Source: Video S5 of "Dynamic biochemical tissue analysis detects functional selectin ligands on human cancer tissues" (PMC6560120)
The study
The authors perfuse microspheres coated with a selectin or an antibody ("DBTA probes") over sections of human tumours in a parallel plate flow chamber, to test whether the tissue carries ligands that can hold the probes under flow.

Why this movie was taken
It belongs to the specificity controls for P-selectin probes on colon cancer. The tissue is a fixed, deparaffinised section of signet ring cell colon carcinoma from a 48-year-old patient. Most likely the probes carry P-selectin and 10 mM EDTA, which chelates the calcium selectin binding needs, is introduced during the recording (listed as "EDTA at 15 seconds"). The supplement's two lists disagree: the other calls this video the human IgG control probe. Transmitted light, single view, no fluorescent marker; probes are dark circles, mean diameter 10 µm. For Fig. 2, wall shear stress was 0.50 dyne/cm² with 250,000 probes/mL. Analysis videos were captured at 10 frames per second; no clock or scale bar is visible in the supplied frames.

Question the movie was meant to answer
How do the probes behave on the tissue under flow, and does this depend on calcium?

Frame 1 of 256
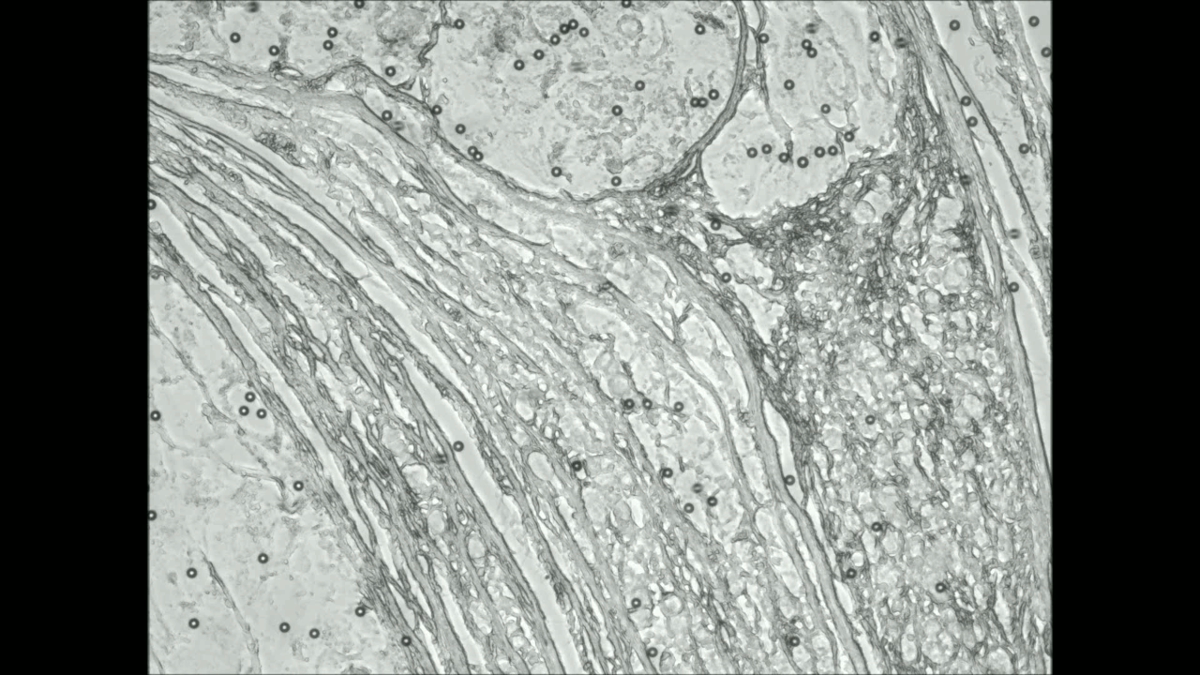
P-selectin normally sits on activated platelets and endothelium, where it catches leukocytes from flowing blood by binding fucosylated, sialylated glycans such as sialyl Lewis x on PSGL-1. Its lectin domain holds these sugars through a bound calcium ion, and the bonds form and break quickly, so a captured cell often rolls rather than stopping dead. Carcinoma mucins can carry similar glycans, which may help tumour cells engage platelets and vessel walls during metastasis. Here the tumour is fixed, so only its preserved surface chemistry can act; the beads supply the selectin and the flow supplies the detaching force. If calcium-dependent bonds hold the probes, EDTA should release them. If this is instead the IgG control, few lasting contacts would be expected.

The section shows pale, cell-poor pools, probably extracellular mucin, bounded by fibrous stroma, beside a dense, cell-rich region. Dozens of probes lie over it, conspicuously over the pale pools and more sparsely over the fibrous bands. Most are crisp rings, consistent with slow or arrested beads near the tissue, while a few are smeared, probably because flow is carrying them quickly. One frame cannot separate rolling from firm binding or chance passage, nor show whether EDTA has arrived.

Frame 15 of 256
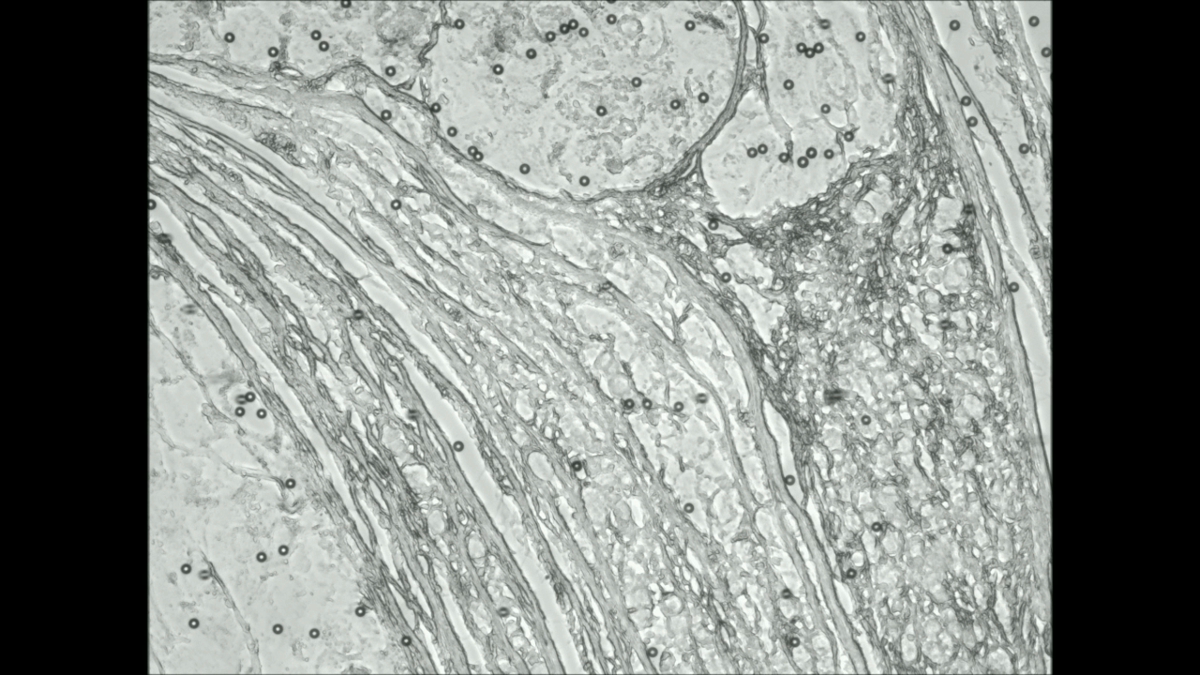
The tissue is holding back many probes against the flow, in a way that fits selectin-like rolling. In the rounded mucin pool, beads creep in one common direction, mostly by less than one to about three bead diameters, while their neighbours hardly move. Smeared beads sweep past over the stroma and are gone from one view to the next, so the flow is on and the slow beads must be braked by the surface. P-selectin bonds that form at the leading edge of a bead and break at the trailing edge would produce this slow travel, and patchy ligand density or bead coating could explain the unequal speeds. Spin itself cannot be resolved.

Some beads stay put, including several over the stroma, perhaps through firmer bonding or trapping by rough tissue. Others leave the stroma and the cell-rich region, suggesting weaker or briefer contacts there. Sustained creeping favours the P-selectin probe over the IgG control, but calcium dependence remains untested, since no general release has occurred.

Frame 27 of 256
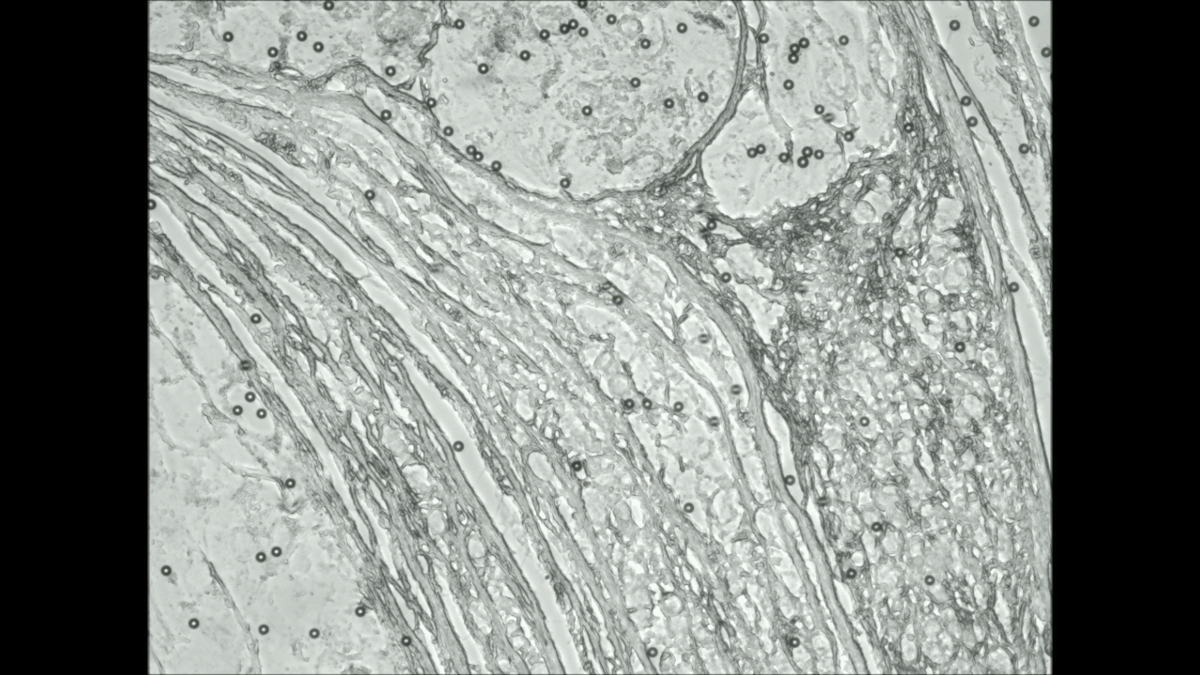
The tissue keeps braking the probes while capturing at least one more, so bonding still balances the pull of the flow. Many beads in the rounded pool, its smaller neighbour and the large pool across the stroma creep the same way as before, some by under one bead diameter, others by two or three. Neighbours in the same pools do not move, so drag alone does not set the pace; local ligand number and the coating on each bead probably do.

The stroma also holds probes: a bead creeps along a fibrous band beside the rounded pool, and another lodges early in the interval near the large pool, then edges forward slowly. The previous note's weaker stromal contacts therefore apply only to some beads. The mucin may have spread carbohydrate ligand into the stroma, or rough fibres may slow beads mechanically.

Smeared beads still pass and most held beads remain, so there is no sign yet of calcium chelation.

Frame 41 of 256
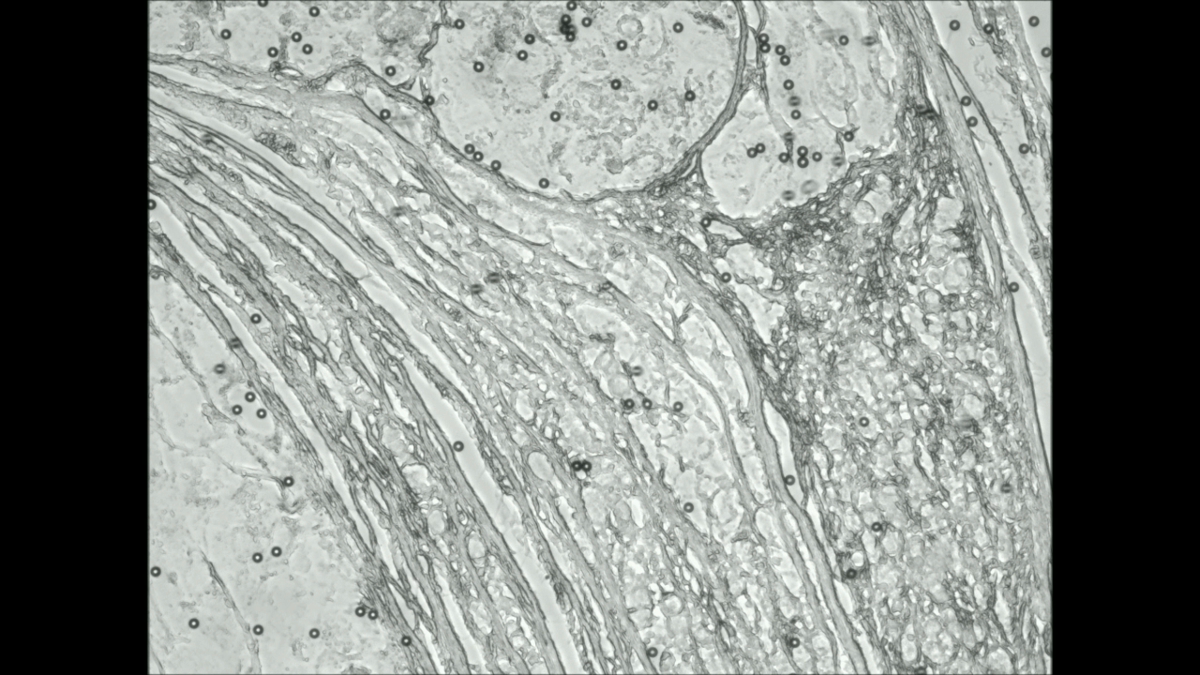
The tissue still holds most probes while a few let go, but almost no passing bead is caught in this interval. The mucin pools sustain the smoothest travel: one bead in the rounded pool covers about three bead diameters while others barely shift, as expected if bonds break behind and re-form ahead at a pace set by local bond number. Several travelling beads now crowd around slower ones on the debris-rich patch there, perhaps because richer ligand or rough material brakes them.

The stroma and cell-rich region mainly lose beads. One leaves a fibrous band early on, and a few disappear from the cell-rich area. In the last frame one bead touches a held bead in the stroma and another reaches a held bead at the edge of the large pool. A stopped bead may disturb local flow and slow the next, so such pairs need not mark extra ligand, and both arrive too late to tell capture from collision.

Losses remain scattered and rolling continues, so general chelation by EDTA is not yet evident.

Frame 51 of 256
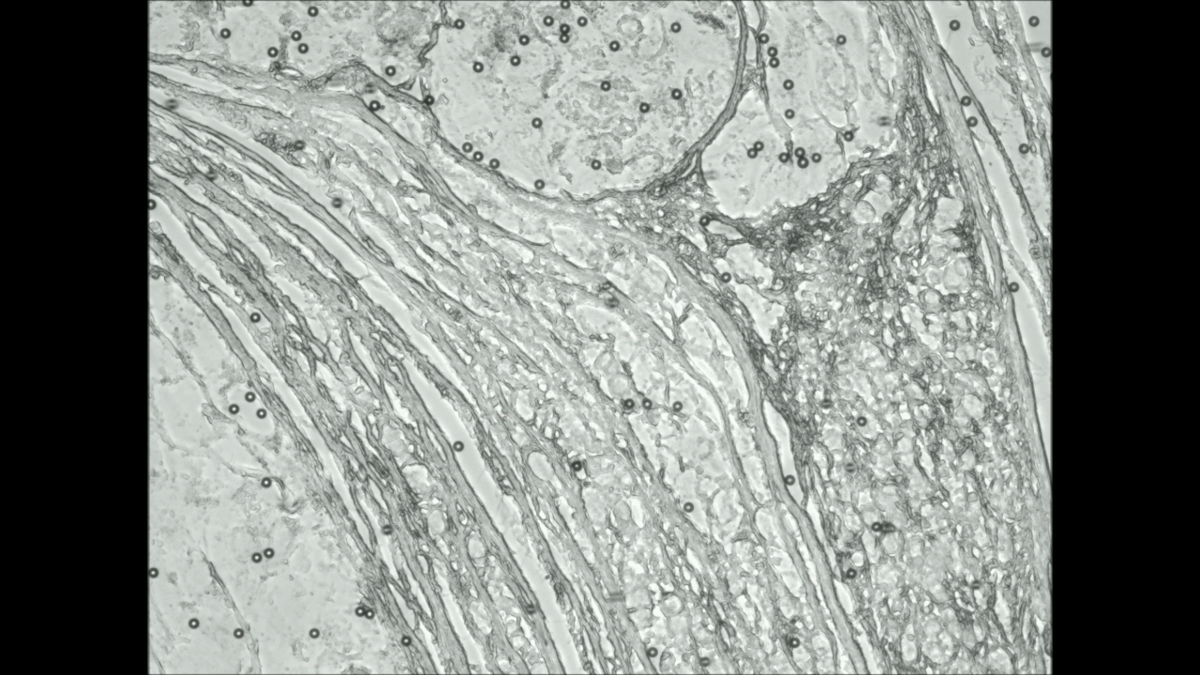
The mucin pools keep their probes rolling slowly, so bonds still break and re-form fast enough to hold beads against the flow. In the rounded pool one bead near the centre advances about two diameters and others about one, while a few hold still. In the large pool two beads also advance about two diameters past unmoving neighbours. The crowd on the debris-rich patch loosens as one bead moves ahead, so that braking is reversible.

Capture also occurs: a bead settles near the lower rim of the rounded pool and stays, while smeared beads cross the same pool uncaught, probably because they ride too high or form no bond in time. The bead newly arrived at the large pool's edge also stays and creeps against its held neighbour. In the stroma, one of two touching beads is gone by the next frame and its partner remains, so that contact was a collision lasting about a tenth of a second rather than a capture.

With gains and losses still scattered, calcium-dependent bonding remains plausible but untested. At the stated capture rate, this is only about 5 s in, before the listed EDTA time.

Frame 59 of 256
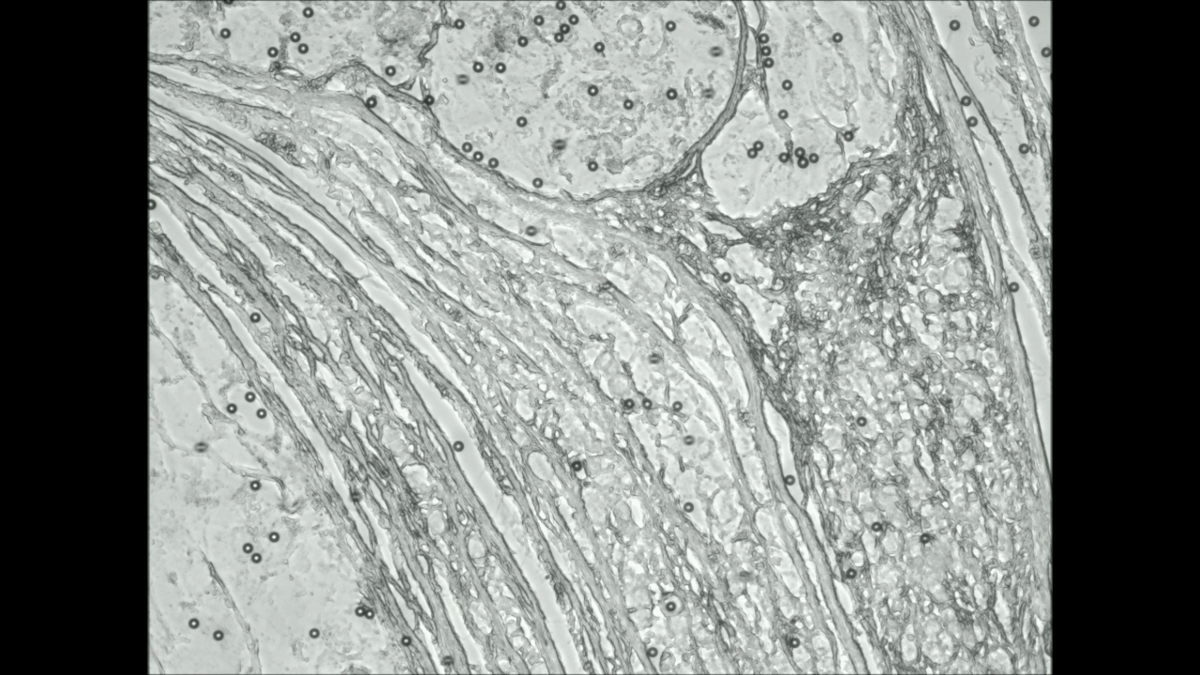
The tissue still captures passing probes and lets others go, so calcium-dependent bonds, if these hold the beads, remain intact. One bead enters the stroma as a smear, sharpens within about four bead diameters and almost stops inside a rounded profile, possibly a signet ring cell. Ligand there could form bonds quickly, but a hollow could equally trap it. Another bead settles in the large pool and starts creeping at once, which fits rolling better than trapping.

The reverse happens at the lower rim of the smaller pool, where a bead inches forward, then vanishes; a smeared bead just downstream, moving several diameters per frame, is probably the same one. Losing its last few bonds would explain such an abrupt release.

Rolling continues in the rounded and large pools, by up to about two diameters, whereas beads beyond the cell-rich region stay fixed. If those are mechanically lodged rather than firmly bonded, they should resist EDTA.

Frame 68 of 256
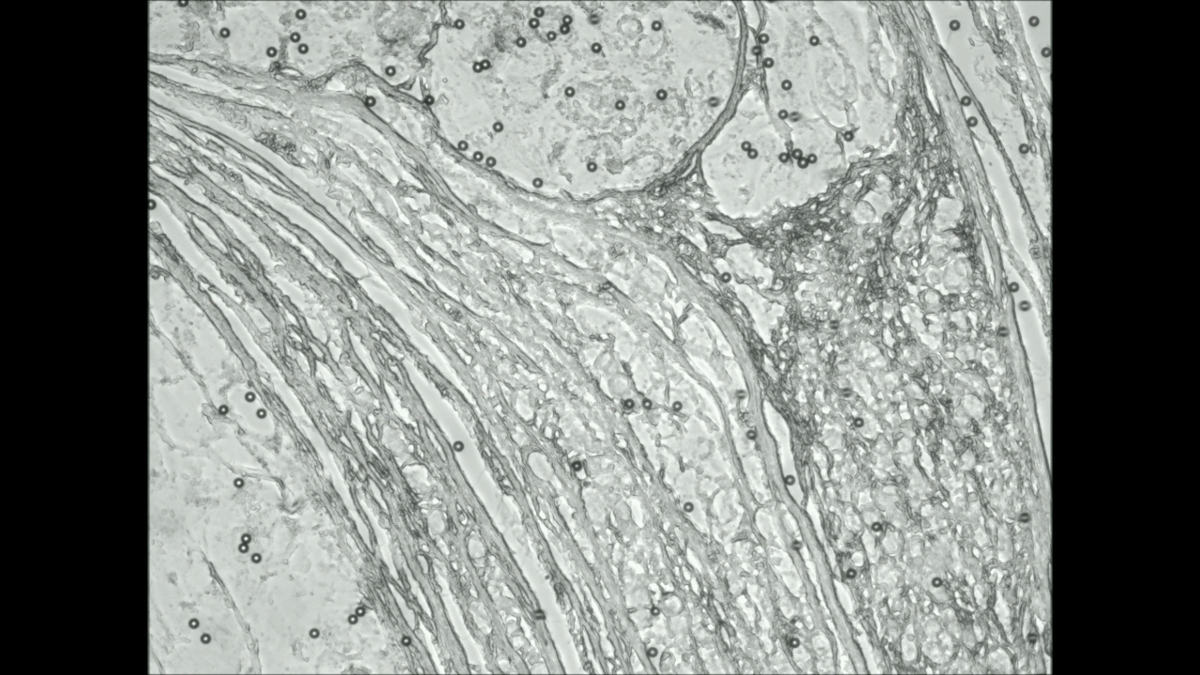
The mucin still lets P-selectin-like bonds turn over quickly, so probes roll without washing away. In the rounded pool two beads advance about two and a half diameters and another closes on a bead that stays put. In the large pool one travels about three diameters and comes alongside a slower bead. In the smaller pool a bead overtakes its unmoving neighbour, so probes only about a diameter apart differ in how firmly they are held, through local ligand or their own coating.

The bead that had stopped inside the rounded stromal profile waits, then slips out by about one and a half diameters and slows again. That weakens the idea of a trap and favours brief bonds, though uneven tissue could also pause it. On a fibrous band, a stationary bead abruptly lets go and leaves within a few frames, as if its last few contacts failed.

Most beads remain, so these releases are isolated and calcium dependence is still untested.

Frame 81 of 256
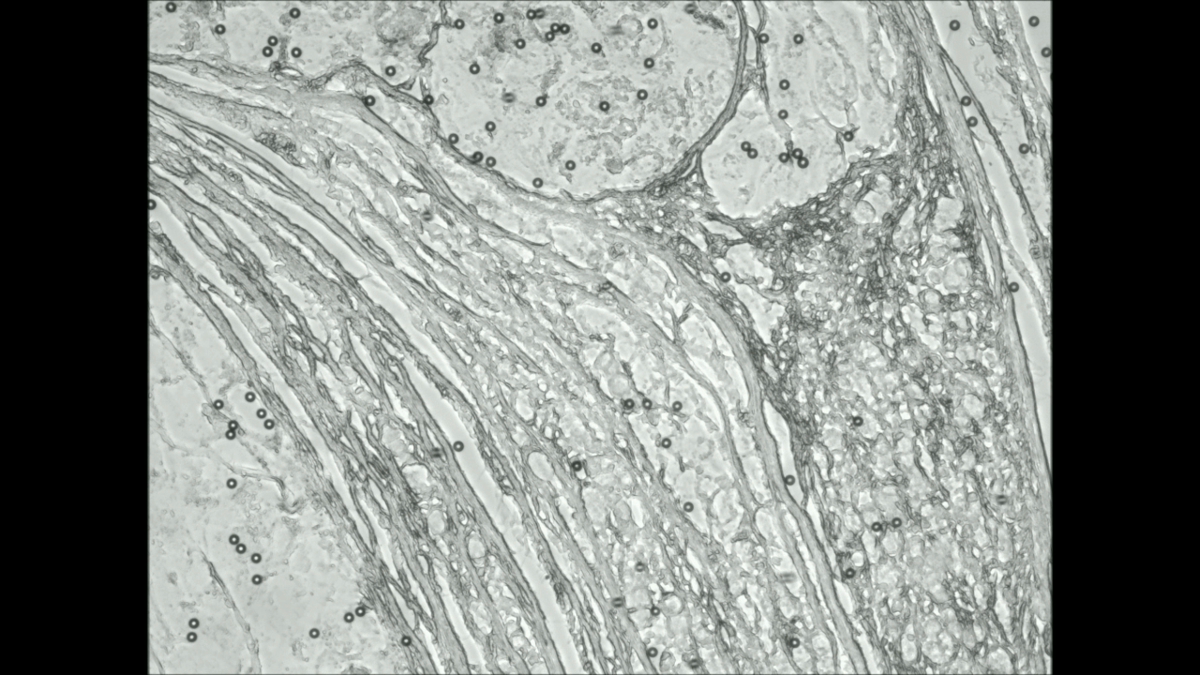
The mucin is now gaining probes faster than it loses them, at least in the large pool, where about four new beads join roughly a dozen already held. Some settle beside earlier arrivals. Free selectin-type ligand could capture them, but slowed flow behind a stopped bead may help.

Rolling persists: in the rounded pool one bead covers about three diameters and several others about two, while beads against its lower rim stay fixed. A bead near that rim follows its curve, so the edge probably steers some probes mechanically.

The stroma also catches a bead early in the interval, then lets it creep nearly three diameters past motionless beads, which strengthens the case for brief bonds outside the pools. In the cell-rich region one new bead slows, creeps up to a held one and stays beside it, while another nearby slides away. Losses also occur along the partition beside the smaller pool.

Continued capture argues against effective chelation of calcium yet; this is about 8 s in at the stated rate.

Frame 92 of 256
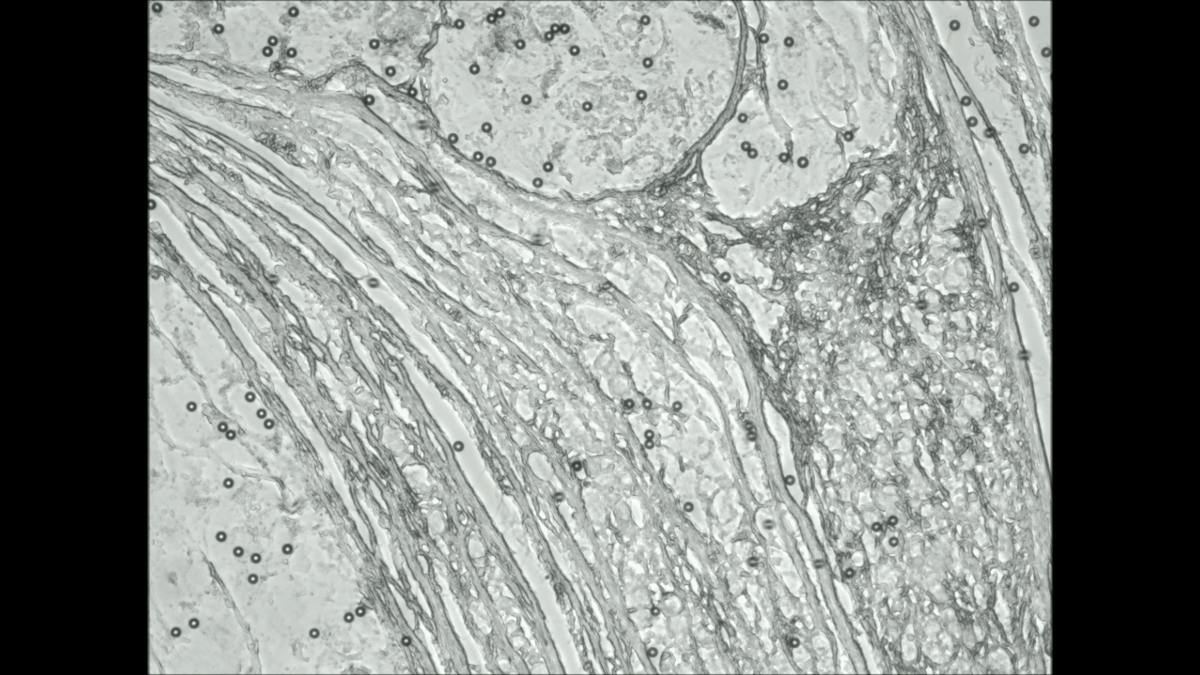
The tissue is still exchanging probes with the flow, and in the cell-rich region it both catches and releases them. A bead arriving beside the held pair there slows over about three diameters and then stops. Progressive braking fits bonds accumulating under it, though rough tissue could act similarly. Nearby, a long-stationary bead holds through the first half of the interval and then leaves, so lasting arrest does not guarantee firm anchorage.

The pools keep the beads rolling: several in the rounded pool advance about two diameters, and one in the large pool nearly three, past neighbours that stay fixed. In the smaller pool one of three clustered beads lets go while the other two stay. A stromal bead creeps under two diameters, and another arrives beside it at the end, too late to call captured.

More smeared beads now cross the stroma, but most held beads remain, so this probably reflects passing supply rather than EDTA release. At about 9 s, calcium dependence is still untested.

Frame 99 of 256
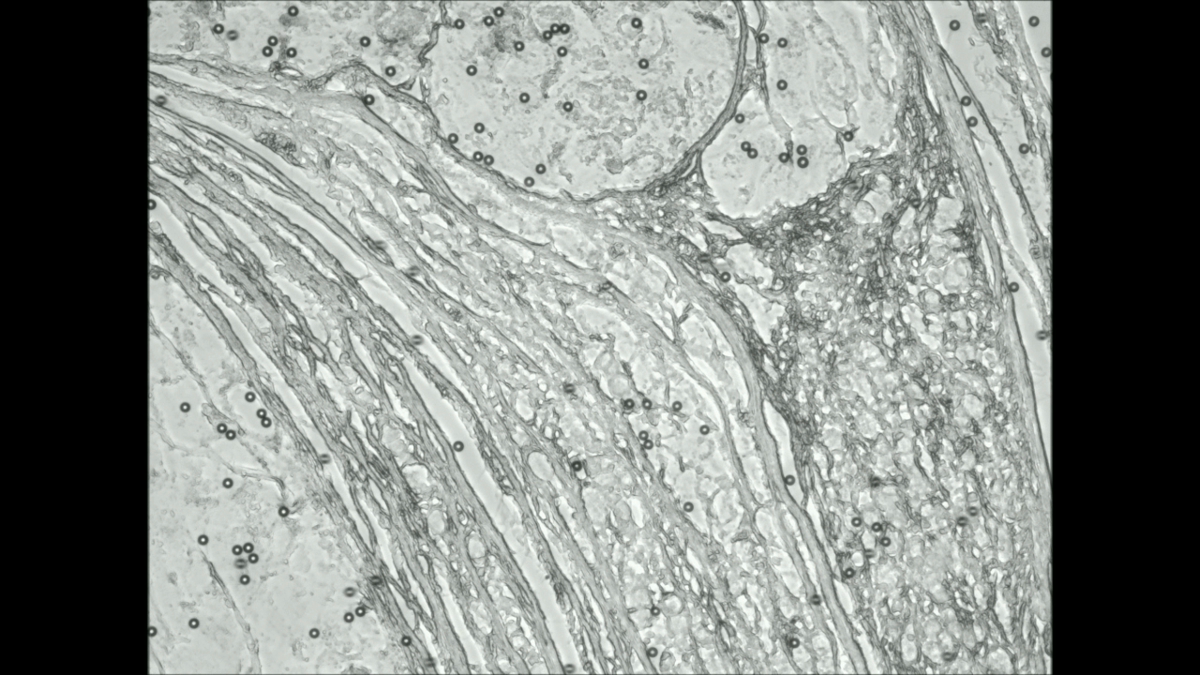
The tissue is breaking and remaking its hold on single probes within tenths of a second, as fast, reversible selectin bonds would allow. Two beads side by side on a fibrous band slip about four diameters in one frame; one stops almost at once and stays, while the other skips past a held pair and is swept off. In the cell-rich region a bead likewise jumps past an unmoving neighbour, then slows. Recapture suggests these beads stay close to the surface between contacts, though rough tissue could also stop them.

In the large pool, a bead slows with each frame over about four diameters as it joins a cluster, either because bonds build up or because neighbours shield it from flow. The smaller pool catches a bead beside a held one, and rolling continues in the rounded pool at up to two diameters. Beyond the cell-rich region all seven fixed beads keep their places, and one passing bead only brushes by, so lodging or firm sticking remains likely there. At about 10 s, continued braking and capture argue against effective chelation yet.

